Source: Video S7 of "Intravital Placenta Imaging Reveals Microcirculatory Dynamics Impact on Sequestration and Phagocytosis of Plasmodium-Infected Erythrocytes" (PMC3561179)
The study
The authors expose the placenta of living, anaesthetised pregnant mice, still attached to the uterus, and use two-photon microscopy to examine maternal blood flow and the behaviour of Plasmodium-infected erythrocytes in the labyrinth, the inner placental region where maternal and fetal circulations lie close together.

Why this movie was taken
It is one of several following individual infected erythrocytes near placental tissue. BALB/c females were mated to CFP-expressing C57Bl/6 males, infected on gestational day 13 with P. berghei ANKA expressing GFP, and imaged on day 18. Blue: CFP, fetal-derived placental tissue, including trophoblast (fetal erythrocytes are CFP-negative). Green: GFP, infected erythrocytes. Maternal blood spaces appear black; no blood-fluid dye is listed for this movie. The black arrow is the authors' pointer. One panel, single focal plane, 1.8 s per acquired frame; the printed clock runs from 0.00 to 4.77 min. Some file frames are repeats. Scale bar 20 µm.

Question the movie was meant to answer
How do infected erythrocytes move over time in the maternal blood space, and how do they behave relative to the fetal-derived tissue?

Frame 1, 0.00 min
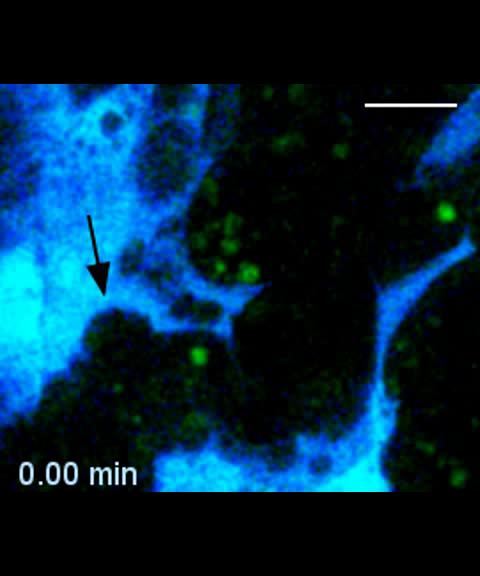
This is the labyrinth of a mouse placenta, where maternal blood percolates through channels lined by fetal trophoblast rather than by maternal endothelium. The trophoblast, with the fetal capillaries behind it, normally forms a thin exchange barrier for gases and nutrients. Here CFP marks the fetal-derived tissue as broad masses joined to slender trabeculae, and the unlabelled spaces between them, up to tens of micrometres wide, are maternal blood space. Uninfected maternal erythrocytes are invisible, so only GFP-expressing parasites report on blood movement. Small unlabelled pockets inside the tissue could be fetal capillaries, nuclei or vacuoles; one plane cannot separate these.

The infected erythrocytes are unevenly distributed. A loose group sits in the recess where a trabecula meets the larger tissue mass, another lies just beneath that trabecula, and others are scattered in open space. Their differing GFP brightness may reflect parasite stage or depth relative to the focal plane. The authors' arrow marks a tissue margin beside a concave bay, with no distinct infected cell at its tip yet.

Nearness is not adhesion: cells in that recess could be bound to trophoblast, trapped in slow flow or merely passing. The movie will test this by showing which cells stay, drift or vanish between scans, and whether the fetal tissue itself moves.

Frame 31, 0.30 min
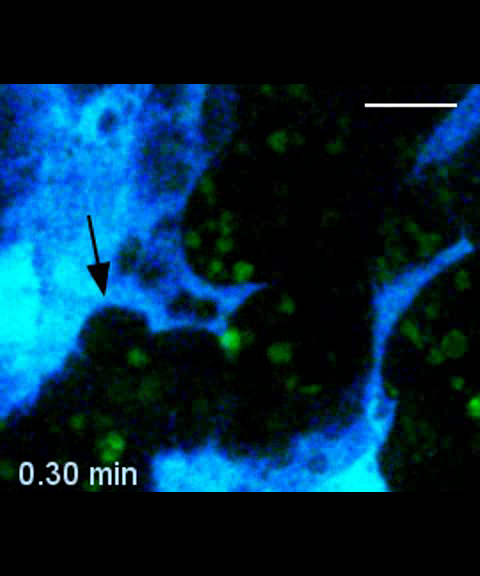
Infected erythrocytes are moving at very different speeds in neighbouring parts of the maternal circulation. Across the slender trabecula almost none is found in the same place from one scan to the next, as expected if flow carries them quickly through the plane. The recess group, by contrast, keeps its arrangement for 18 s and shifts only with the trophoblast beside it. A few dim infected cells in the open space beyond the recess, well clear of visible fetal tissue, hold position just as well, so standing still here does not require contact with trophoblast in this plane. Near-stagnant blood could explain both, although adhesion in the recess is not excluded.

The infected cell beneath the trabecula drifts steadily past toward the arrowed bay, about 12 µm relative to the tissue, or roughly 0.7 µm/s. Another arrives at the trabecula's tip within seconds, then creeps along its edge toward the underside without leaving. Erythrocytes cannot crawl, so weak local flow is probably carrying both; brief adhesive contacts could also be slowing the cell at the tip. The drifting cell lies clear of the tissue in this plane, so sluggish flow alone could explain its pace.

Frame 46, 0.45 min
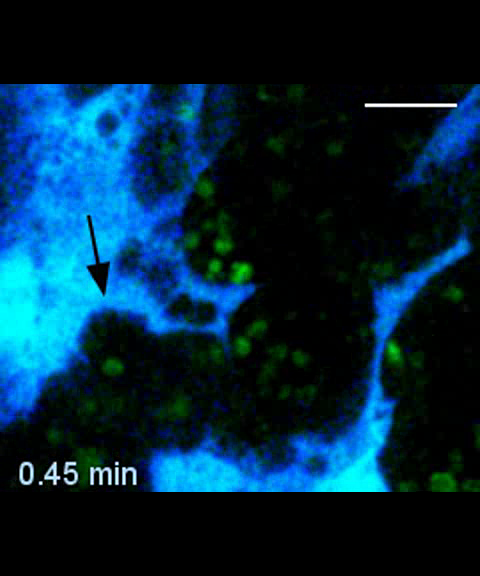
Slow maternal blood is probably sweeping infected erythrocytes under the trabecula. The cell near the arrowed bay crosses its mouth at roughly 0.6 µm/s, still clear of trophoblast. The cell at the trabecula's tip slides about 4 µm to the underside and fades, likely leaving the focal plane, while others gather behind it. A cell in the open nearby creeps in a similar direction at a comparable pace. This weakens the suggestion that adhesion slowed the tip cell, and not all open space here flows fast.

Across the slender trabecula, one infected cell settles against the trophoblast and stays for several seconds, appearing elongated, while a neighbour a few micrometres away is carried past at about 3 µm/s. Slow flow near the wall or a transient bond could hold it back; its shape may reflect shear or scan distortion. The recess group persists for 27 s, still compatible with adhesion or stagnation. The tissue shifts slightly, so some brightness changes may reflect focus.

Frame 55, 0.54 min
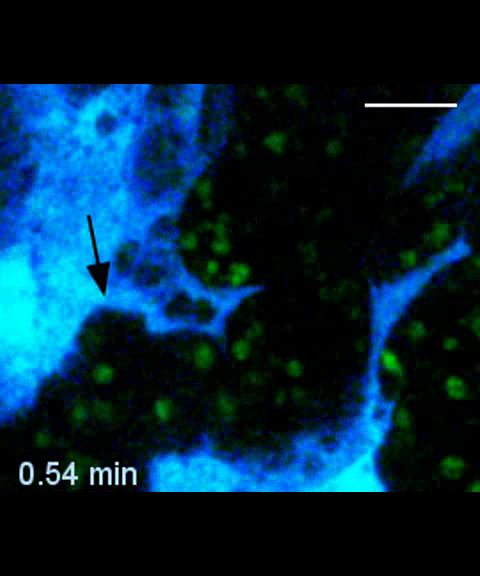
Weak maternal flow is still carrying infected erythrocytes under the trabecula. Several separate cells there drift the same way toward the larger tissue mass at about 0.4–0.7 µm/s, including the one crossing the arrowed bay, and this shared pace fits slow plasma flow better than individual adhesion. The cell that slid off the trabecula's tip and dimmed can be followed faintly along its underside and is brightening again, so it had probably drifted partly out of the focal plane. A cell just off the tip lags, moving only about 1 µm in 5.4 s, so drag near the wall or a brief bond may slow it.

The elongated cell on the slender trabecula slips only about 2 µm along the trophoblast, while GFP-positive cells in the adjoining channel change from scan to scan. Its shape persists over several scans, making scan distortion less likely. It is being dragged along the wall far more slowly than the blood beside it, through wall drag, weak bonds or both.

The recess group now holds its arrangement for 32 s. Faint GFP also shows in pockets inside the fetal tissue, so they might be narrow maternal channels, although out-of-focus signal remains possible.

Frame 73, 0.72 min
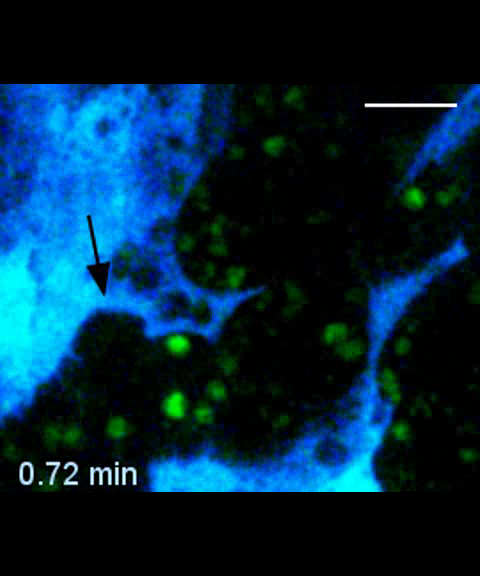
Slow maternal flow now brings an infected erythrocyte against the underside of the trabecula. It is probably the cell that met the trabecula's tip at 0.06 min, since its faint track under the tissue is unbroken from scan to scan; because it was very dim between 0.45 and 0.51 min, a replacement cannot be fully excluded. It travels about 6 µm in 10.8 s, its step speed falls from roughly 0.8 to 0.4 µm/s as it closes on the trophoblast, and its GFP rises strongly as it comes into focus. It is still sliding, so contact is not yet adhesion. Two cells farther from the wall cover about 11 µm, near 1 µm/s, a gradient expected from wall drag alone. The arrowed-bay cell drifts past and fades, probably leaving the plane.

The laggard near the trabecula's tip creeps for a few more seconds, then moves off at about 0.4–0.5 µm/s, so any bond there was transient. The elongated cell on the slender trabecula slips about 5 µm farther along the wall, keeping its shape, so it is slowed but not anchored. The recess group, though dimmer, persists at 43 s, with adhesion and stagnation still unresolved.

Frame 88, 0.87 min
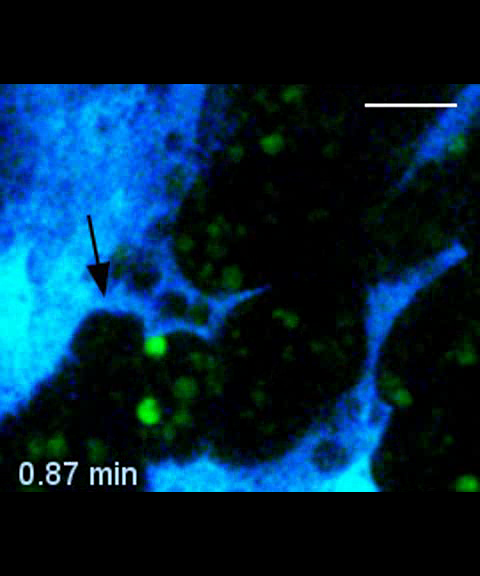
The infected erythrocyte under the trabecula is being carried along the trophoblast rather than captured by it. It slides about 4.5 µm in 9 s, near 0.5 µm/s, reaching the lip of the arrowed bay without pausing. The bright cell about 14 µm deeper in the maternal space slows from roughly 1 µm/s to the same pace, so the wall-drag gradient I proposed does not hold here. This shared speed fits bulk plasma drift and argues against firm adhesion, though brief weak bonds cannot be excluded.

Blood near the recess appears almost stagnant. The recess group persists at 52 s, and several infected cells farther out, well clear of CFP tissue in this plane, also hold position. That tilts the explanation toward trapping in still blood, unless tissue out of plane holds them.

Faster flow persists elsewhere: a bright cell beside the upper trabecula travels at about 2 µm/s, then fades, probably leaving focus. On the slender trabecula, the elongated profile has given way to rounder cells, further weakening the case for one tethered cell.

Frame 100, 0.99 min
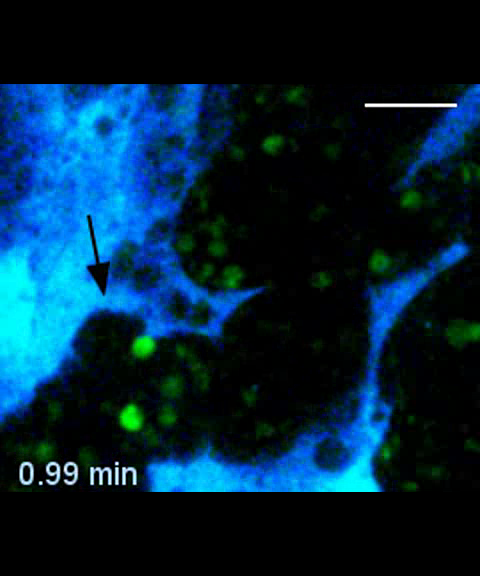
Infected erythrocytes still ride a slow common drift beneath the trabecula. The one touching trophoblast slides about 2.8 µm in 7.2 s, in even steps of about 0.4 µm/s, and passes the lip of the arrowed bay without stopping. The bright cell deeper in the maternal space moves about 4 µm, or 0.55 µm/s, and two dimmer cells between them cover about 3 µm. The speeds diverge again, yet the intermediate cells keep the wall cell's pace, so I would not revive a simple wall-drag gradient. Smooth sliding argues against firm adhesion, although weak rolling bonds could look similar.

Flow is quicker past the far trabeculae, where one infected cell follows the upper one at about 2 µm/s and another skirts the slender one's upper arm at 1–1.4 µm/s. On that trabecula's far side, the cells near the wall change between scans, so no lasting attachment is seen.

The recess group and an isolated cell well clear of CFP tissue remain in place at 59 s, again favouring near-stagnant blood.

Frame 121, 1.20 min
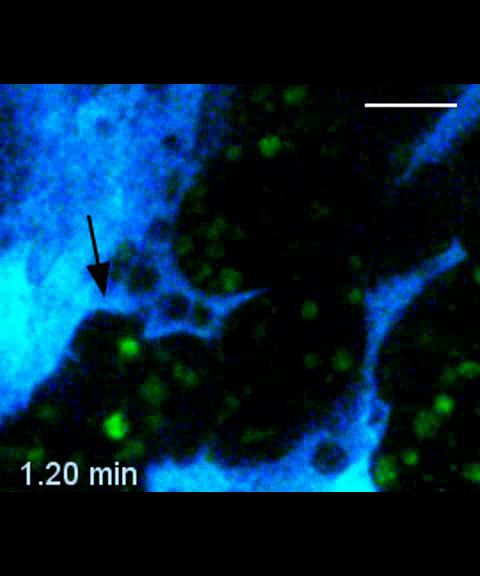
Maternal flow beneath the trabecula is weakening while infected erythrocytes still drift together. Over 12.6 s, the cell that had touched trophoblast, its bright neighbour deeper in the maternal space and a dimmer cell between them each travel only 3–4 µm, about 0.3 µm/s. Because cells at different distances from the wall slow alike, falling bulk flow explains this better than new bonds. The wall cell clears the trabecula's lip into the mouth of the arrowed bay, further evidence against firm adhesion; its slight late dimming could be a small change in depth.

Beyond the trabecula's tip, an open-space cell drifts about 7 µm, near 0.55 µm/s. Across the slender trabecula, blood remains quick: what appears to be one cell advances at 3–5 µm/s, and several infected cells appear there by the end. A bright one lies against the trophoblast at 1.14 min but not at 1.20 min, so that contact is brief.

The recess group, dimmer but similarly arranged at 72 s, remains compatible with stagnation or binding.

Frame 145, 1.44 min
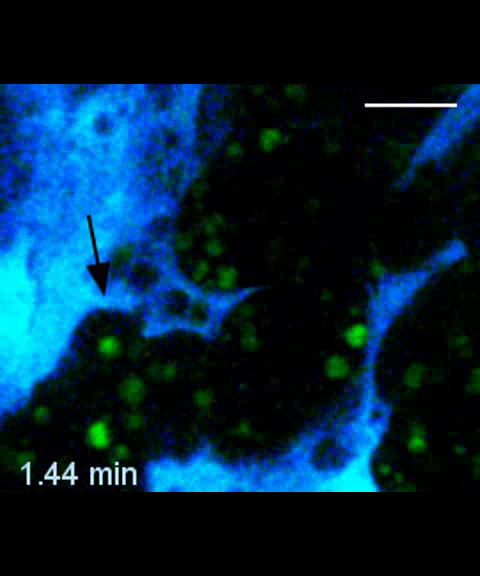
Maternal blood beneath the trabecula has settled into a slow, steady drift rather than stopping. Over 14.4 s the infected erythrocyte leaving the trabecula, its bright neighbour deeper in the maternal space and a dimmer cell between them each travel about 4–4.5 µm, near 0.3 µm/s, so bulk flow still explains their motion better than individual adhesion. The first cell enters the arrowed bay without touching its margin, now about 4 µm away in this plane. It dims until about 1.35 min, then brightens again, as a cell bobbing slightly through the focal plane would.

The slender trabecula separates slow blood from fast. On the side facing the recess, one infected cell creeps only about 2 µm while clear of the trophoblast, and a bright cell sits against the wall at 1.44 min, too recently to call bound. Across the trabecula, one bright cell travels at about 3.4 µm/s early on, while another nears the trophoblast and slows from about 2.3 to 0.9 µm/s, so wall drag or falling flow reaches that channel too.

The recess group and the isolated open-space cell persist at 86 s, again compatible with near-stagnant blood.

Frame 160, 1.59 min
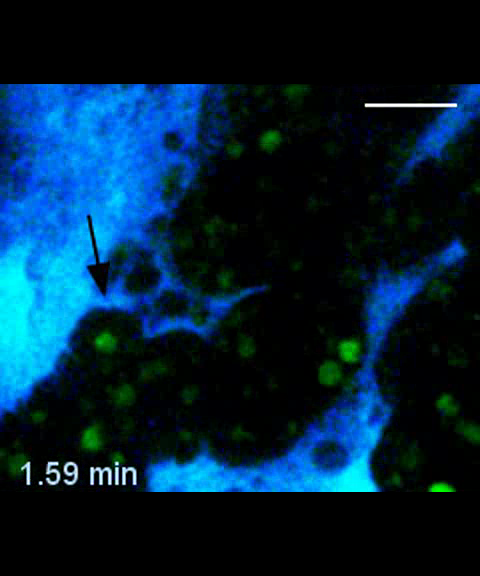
The slow maternal flow beneath the trabecula is weakening further. Over 9 s the infected erythrocyte in the arrowed bay advances only about 1.2 µm, near 0.13 µm/s, while its bright neighbour and the dimmer cell between them each cover about 2 µm. All slow together and the bay cell remains about 4 µm clear of its margin, so fading flow explains this better than binding.

The bright cell against the slender trabecula was not captured: it slides steadily about 4 µm and edges off the trophoblast, following its companion. Across that trabecula an infected cell still travels at roughly 2–4 µm/s, so the two channels probably have partly separate supplies.

The recess group dims sharply after 1.53 min, but pockets in the fetal tissue change outline too, so a depth shift is likelier than dispersal. The isolated open-space cell holds position at 95 s. Faint GFP persists in the tissue pocket near the arrow and in one toward the trabecula's end, making narrow maternal channels there more plausible, though out-of-focus signal remains possible.

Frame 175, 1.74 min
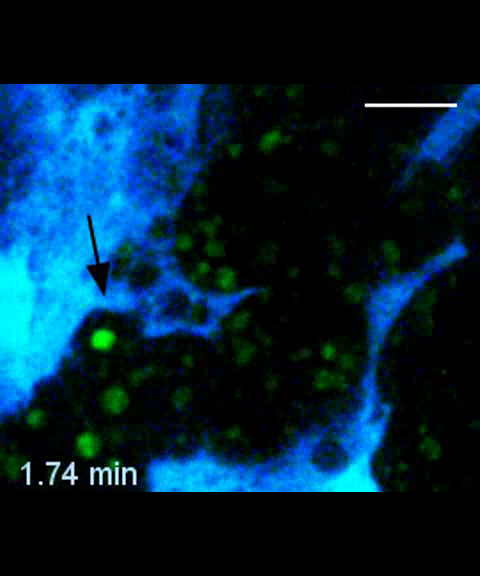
Slow maternal blood around the trabecula nearly stalls, then partly restarts, leaving the infected erythrocyte in the arrowed bay behind. For about 4 s that cell, its bright neighbour, the dimmer cell between them and the pair by the slender trabecula all move very little. A simultaneous lull, including cells clear of trophoblast, points to faltering flow. The neighbour and dimmer cell then advance about 1–1.5 and 2 µm, while the bay cell shifts only about 0.6 µm, partly inward, and brightens, probably nearing focus. It lies about 3 µm from visible fetal tissue, so shelter in a near-dead-end pocket is likelier than binding, unless it touches trophoblast out of plane.

Across the slender trabecula, an infected cell moves at first at only about 1.5–2 µm/s, so flow may be falling there too.

The recess group reappears in place as that pair dims and tissue outlines change, supporting a depth shift over dispersal. The isolated open-space cell persists at 104 s.

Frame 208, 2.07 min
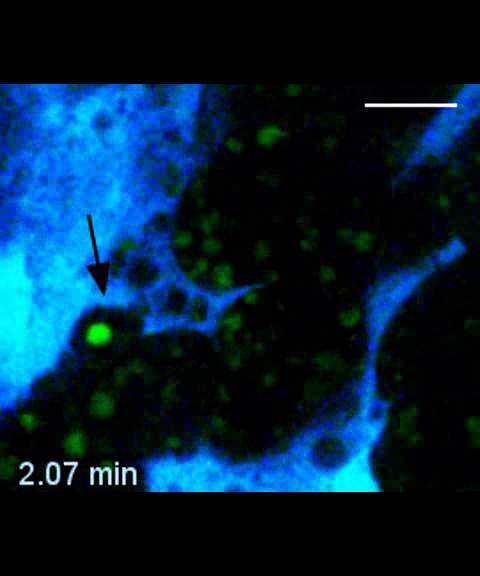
Maternal flow continues as a very slow drift, but it no longer carries the infected erythrocyte in the arrowed bay along with it. Over 19.8 s that cell moves only about 0.8 µm relative to the trophoblast, and that partly deeper into the bay, while three infected cells deeper in the same space each creep about 2.5–3 µm, roughly 0.12–0.16 µm/s, past it. It had already lagged at 1.74 min, so this is sustained retention. It stays bright and round, with 2–3 µm of dark space between it and visible fetal tissue. Shelter in a slack eddy at the head of the bay remains the simplest explanation, and fits its inward creep; tethering to trophoblast just above or below the plane would look similar.

Along the slender trabecula's recess-facing side, infected cells slide several micrometres close to trophoblast without stopping, so proximity alone does not hold cells.

The recess group and isolated open-space cell persist at 124 s. GFP also lingers in the tissue pocket near the arrow, possibly a nearly stagnant channel, though uptake or out-of-focus signal cannot be excluded.

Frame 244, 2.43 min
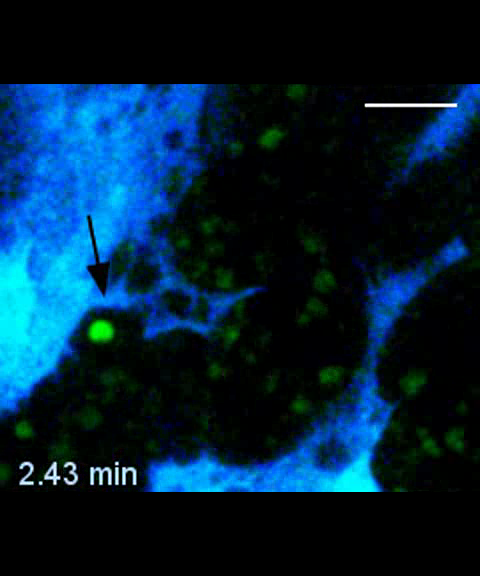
The infected erythrocyte in the arrowed bay is not carried off with its neighbours but creeps slowly deeper. It moves about 0.8 µm toward the head of the bay in 21.6 s, or 0.04 µm/s, staying bright and round and now about 1.5 µm from visible trophoblast. Flow in the adjoining maternal space is nearly spent too: one deeper cell creeps about 2 µm, mostly in the first half, then almost stops, while a dimmer one drifts perhaps 3 µm before fading. A cell that still moves inward is unlikely to be firmly anchored, although a loose tether could allow it; a renewed flow would test this better.

On the slender trabecula's recess-facing side, an infected cell advances about 3 µm, near 0.14 µm/s, close to trophoblast without stopping. Across that trabecula, what looks like one cell travels at about 2 µm/s, so slowing there has not become stasis.

The recess group and isolated open-space cell persist at 146 s. Late changes in tissue outlines suggest a depth shift, so fading GFP in the tissue pocket need not mean clearance.

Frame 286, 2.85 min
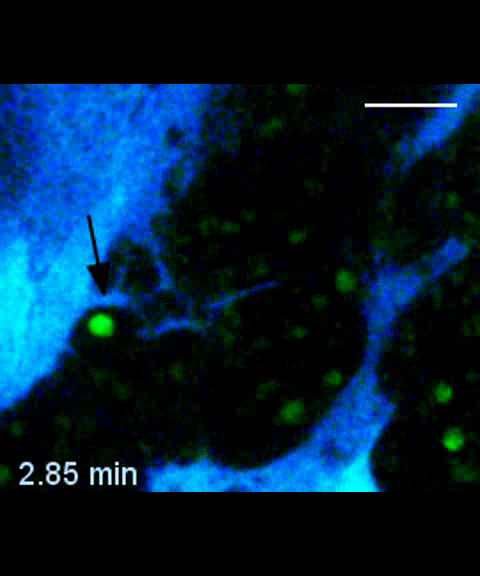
Infected erythrocytes again enter this maternal space from beyond the slender trabecula, but the inflow does not free the one in the arrowed bay. One infected cell appears to round the trabecula's upper arm into the recess-facing space, covering about 12–13 µm in 18 s (0.7 µm/s) without sticking. Another follows along that channel, slowing from nearly 2 to 1–1.5 µm/s.

The bay cell creeps about 0.8 µm farther inward in 25 s, its edge now little more than 1 µm from the margin. Nearby blood is also nearly still, so the inflow may not reach it; shelter and tethering remain unresolved.

The infected cell near the slender trabecula's recess-facing wall now almost stops, shifting only 1–2 µm. Its neighbour creeps only about 2 µm, so weak flow could explain both. Across the trabecula, two cells travel at roughly 1–1.5 µm/s, suggesting slower flow there than before.

The recess group and isolated open-space cell dim together at about 2.6 and 2.85 min as the trabecula's CFP thins and its pockets open out, and all recover in between. Tissue and cells changing together supports depth shifts over dispersal.

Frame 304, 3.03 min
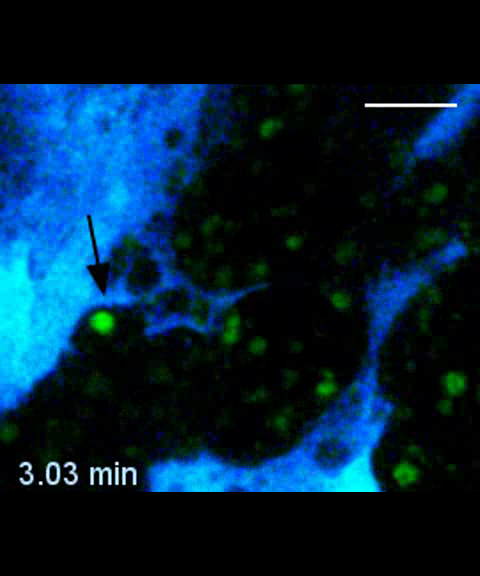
Maternal flow is restarting on the recess-facing side of the slender trabecula, while the infected erythrocyte in the arrowed bay stays put. The cell that stopped near that trabecula's wall slides about 3 µm along it in 10.8 s, and its deeper neighbour about 3.5 µm, near 0.3 µm/s. Their joint restart supports the earlier pause being slack flow, not binding. The cell entering by the upper arm advances at about 0.4 µm/s.

The bay cell shifts only about 0.6 µm, its edge within about 1 µm of visible trophoblast. A faint infected cell some 15–17 µm away, under the trabecula, drifts about 2 µm in the same time, so weak flow reaches that part of the space, but no tracer marks the bay itself and shelter remains as likely as tethering.

Across the slender trabecula, one infected cell covers about 19 µm at a steady 1.8 µm/s, so the slowing I suggested there has not lasted.

Infected cells brighten in place beside the other trabecula's end as its pockets sharpen. The recess group returns too, faintly and in its old arrangement, indicating a depth shift rather than new capture.

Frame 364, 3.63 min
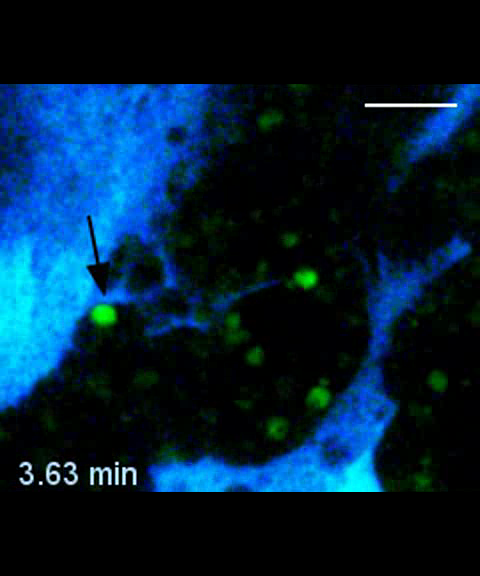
The infected erythrocyte in the arrowed bay creeps deeper until it appears to touch trophoblast, by about 3.4 min. It closes about 1 µm on the margin over 36 s, allowing for a small tissue shift, and is still bright and round, so it has been retained for nearly 2 min. A gradual approach fits slack eddy flow nudging it inward; contact now makes binding possible but does not demonstrate it.

Flow in the adjoining maternal space is fading again. The cell by the slender trabecula's recess-facing wall and its deeper neighbour move only about 2–3 µm, under 0.1 µm/s, and a faint infected cell about 16 µm from the bay cell drifts about 4 µm at 0.1 µm/s. A bright infected cell drifts toward the other trabecula's tip at about 0.2 µm/s, while a dimmer one beside that trabecula's end hardly shifts, perhaps sheltered or loosely bound.

Across the slender trabecula, blood still moves: one infected cell advances at 1.2–1.4 µm/s, and another appears to slide along the trophoblast at a similar speed and is gone by 3.63 min, so contact there does not arrest it.

The recess group keeps its arrangement until about 3.3 min, then fades as tissue pockets blur, again suggesting a depth shift. The isolated open-space cell is still there.

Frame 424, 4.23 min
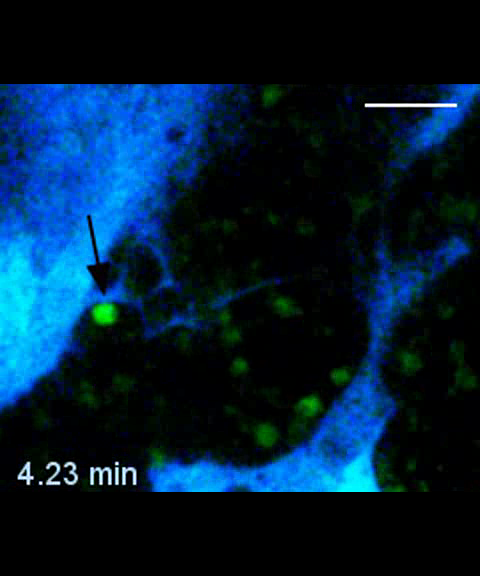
Maternal blood keeps creeping through the recess-facing space, while the infected erythrocyte in the arrowed bay is essentially stationary. It shifts no more than about 0.3 µm in 36 s, still round and apparently touching trophoblast, having lagged there for roughly 2.5 min. Its earlier inward creep has ended, as expected once a cell is pressed or bound against the wall. A faint infected cell about 16 µm away drifts 4–5 µm over the same time, so weak flow of about 0.13 µm/s passes nearby; the bay itself carries no tracer, so adhesion is more plausible than before but unproven.

A bright infected cell passes the other trabecula's tip to its underside, covering about 8 µm (0.2 µm/s), with a dimmer companion at a similar pace; neither is captured. The cell along the slender trabecula and its deeper neighbour both move about 2–2.5 µm, again favouring weak flow over binding, and a third comes into view against that wall.

The isolated open-space cell, in place for more than 3.5 min, now appears to drift about 5 µm, so it was not firmly fixed either.

Flow is quicker by the slender trabecula's upper arm, where what appears to be one cell travels at 1.3–1.8 µm/s before fading.

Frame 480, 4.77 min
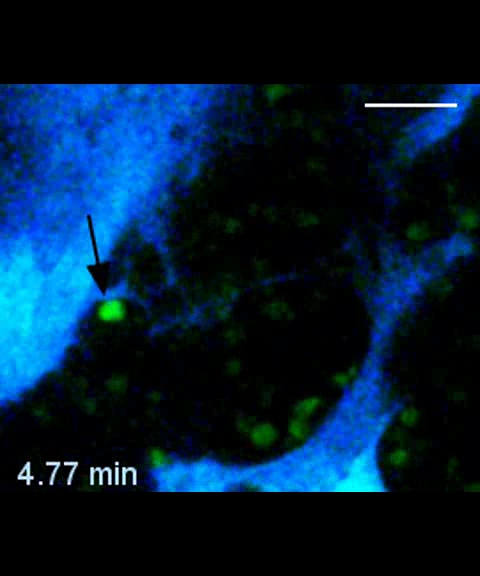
The infected erythrocyte in the arrowed bay remains held against trophoblast, now about 3 min after it first lagged behind its neighbours. It slips about 0.6–0.8 µm along the margin in 32 s after allowing for tissue shift, so it is less fixed than I suggested. A loose tether, slack eddy flow or a small depth change could all allow this.

Nearby flow has almost stopped. A cell beneath the trabecula moves only 1–2 µm, and the infected cells near the slender trabecula's recess-facing wall shift about 1 µm, so no strong flow tests the bay cell's hold.

Across that trabecula, infected cells still move along the trophoblast without a clear lasting arrest.

The other trabecula, broad at the start, is now only a thin CFP wisp in this plane, while the large tissue mass has barely dimmed; a slow depth change is likeliest, though thinning of the trophoblast could contribute.

Overall, cells moved or stood still with their local blood, and contact rarely stopped them. The bay cell is the best candidate for binding, but cells well clear of visible tissue stood still even longer. In *P. falciparum*, VAR2CSA on infected erythrocytes binds placental chondroitin sulfate [PMC4996535]; this movie cannot show whether comparable ligands act here.

